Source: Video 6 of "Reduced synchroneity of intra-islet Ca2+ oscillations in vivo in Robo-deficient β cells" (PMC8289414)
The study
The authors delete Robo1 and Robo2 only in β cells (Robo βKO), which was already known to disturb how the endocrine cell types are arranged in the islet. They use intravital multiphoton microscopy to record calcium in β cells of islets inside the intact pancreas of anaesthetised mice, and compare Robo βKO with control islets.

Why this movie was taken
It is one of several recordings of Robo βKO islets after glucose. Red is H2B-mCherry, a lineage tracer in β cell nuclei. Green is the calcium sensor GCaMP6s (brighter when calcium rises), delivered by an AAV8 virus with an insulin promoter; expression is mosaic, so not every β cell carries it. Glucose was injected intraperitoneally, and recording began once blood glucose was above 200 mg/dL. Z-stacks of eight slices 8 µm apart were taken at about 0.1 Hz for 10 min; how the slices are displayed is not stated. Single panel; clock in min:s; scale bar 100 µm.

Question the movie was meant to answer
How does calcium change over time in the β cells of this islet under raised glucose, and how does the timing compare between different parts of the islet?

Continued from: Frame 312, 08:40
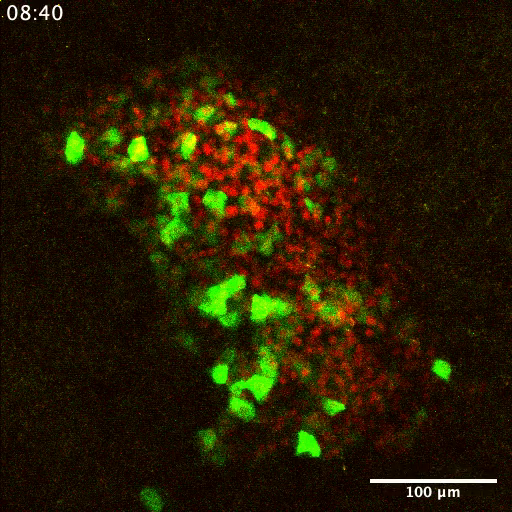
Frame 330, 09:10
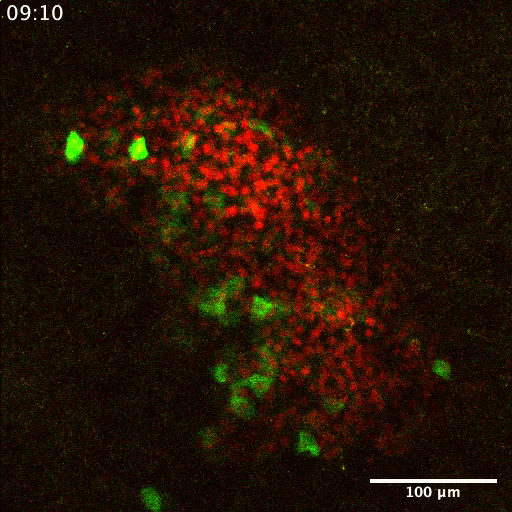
Β cells across the islet complete their fifth shutdown and enter a silent phase, probably with the membrane repolarised and calcium being pumped out of the cytosol and into the ER. GCaMP6s drops most between 08:40 and 09:00, then more slowly to 09:10, in the upper-flank, mid-flank and lower clusters, the deep cells and the far-edge cell. This tail outlasts the sensor's own decay, so it fits slow calcium clearance.

The brightest opposite-pole cells still look full at 08:50, when the upper-flank cells have clearly dimmed, and fall by 09:00. Saturation could create this delay, because dimmer cells near the same pole had already fallen by 08:40-08:50. The mid-flank cores now fade too, so they were not in a separate active state. Two polar cells stay bright, as in earlier silent phases. The sensor-bearing cell outside the islet and the H2B-mCherry nuclei hold steady, arguing against signal loss. Distant regions fall silent within about 10-20 s of each other, again supporting coordination.

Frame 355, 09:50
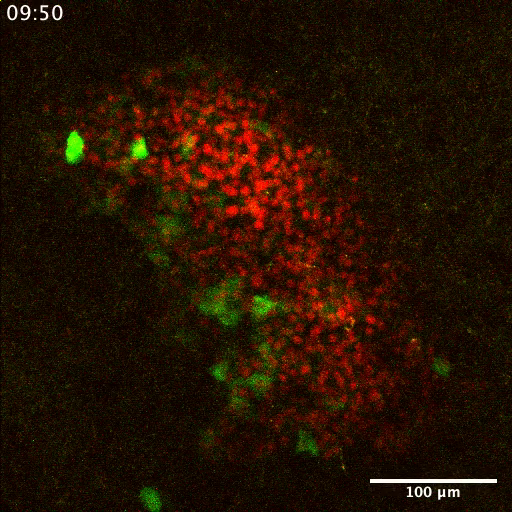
Β cells across the islet stay silent until 09:40, with pumps probably still lowering cytosolic calcium, and by 09:50 some begin what is probably a sixth rise. GCaMP6s fades slowly in the flank clusters, the opposite-pole cells and the outermost polar cell. That polar cell then surges at 09:50, as it did at 06:20, along with the lower margin of the mid-flank cluster, as at 00:40 and 04:30, and dim cells along the same flank from the upper pole to mid-flank. These cells have probably reached their firing threshold first.

Most of the lower cluster, the opposite-pole cells, the far-edge cell and the deep cell beside the upper flank remain dim, so the islet is not yet recruited. The dim flank cell between the upper and mid-flank clusters is among the first, as it was at 02:30, 04:30 and 08:10, so much of the firing order recurs.

H2B-mCherry nuclei and the sensor-bearing cell outside the islet stay steady, arguing against a gain change. First signs of rises are about 100-120 s apart, so the shared rhythm probably continues, but this single sample cannot show whether distant regions will follow.

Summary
Β cells couple blood glucose to calcium. Known physiology: glucose metabolism closes KATP channels, the membrane depolarises, voltage-gated calcium entry drives insulin release, and connexin36 gap junctions let neighbours fire together. This Robo βKO islet was probably clearing calcium after an earlier burst at 00:00. It then fired five islet-wide calcium rises, at 00:50, 02:40, 04:40, 06:30 and 08:20, spaced about 110–120 s apart, and a sixth appeared to begin at 09:50. Each active phase lasted about 30–45 s at half height in most cells, then calcium fell quickly and drifted down slowly, as pumps probably cleared it. The slow period suggests metabolic control of KATP channels, although metabolism was not measured. Departures were brief and regional: the upper-pole half dipped at 01:00, the lower end dipped and refired at 03:00–03:10, and a group of upper-pole cells fired without the rest at 06:10. H2B-mCherry nuclei did not change in step with GCaMP6s, so focus or gain changes are unlikely causes.

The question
Calcium oscillates slowly, and sensor-bearing cells from pole to pole share nearly every rise and fall. Compare the high, shared state at 04:40 with the low states at 01:50 and 08:00. The median correlation between pairs of cells is about 0.93. Measured the same way, a control islet of this study (Video 1) gives 0.90, one Robo βKO islet (Video 7) 0.92 and another (Video 4) 0.53, so this islet is among those that keep synchrony. Regions differ by about one sample: the outermost polar cell and mid-flank cells are repeatedly early (04:20–04:30, 08:10, 09:50), while upper-pole, deep and lower-end cells often trail. The movie clearly shows coordination within 10–20 s, but 10 s sampling cannot resolve wave direction or speed, and mosaic expression and saturation hide some cells. One islet cannot show what Robo loss does in general.

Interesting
1. Small cells beside and beyond the lower cluster tend to start late and stop first (01:20, 05:10, 07:00, 08:40), so their active phase is about 25–35 s against about 40 s in the upper flank. In the second cycle they refired at 03:10 instead. They may be less excitable or weakly coupled. Confidence is moderate, because 10 s sampling is coarse. Test: image one plane at 5 Hz or faster with lower gain, with and without a gap-junction blocker in isolated islets.

2. The order of early cells largely recurs at 02:30, 04:30 and 08:10, yet the burst at 06:10 began among cells that usually trail, and it did not spread. In isolated mouse islets imaged in 3D, wave-leading cells lie at the periphery and change over time (PMC11820133). Here the early group looks more stable, with moderate to low confidence, since strong expression makes small rises visible sooner. Test: normalise each trace, then photoablate or optogenetically silence early cells.

3. Two sensor-bearing cells ignore the shared rhythm. The one outside the islet stays steady through every cycle (01:50, 04:40, 08:00), and a thin cell inside lights up alone at 03:40–03:50 and again at 05:00. They may be uncoupled β cells, which would argue against a shared humoral drive, or non-β cells with leaky promoter activity. I am confident of their timing but not of their identity. Test: stain for insulin, somatostatin and connexin36 after imaging, and check for the lineage tracer.

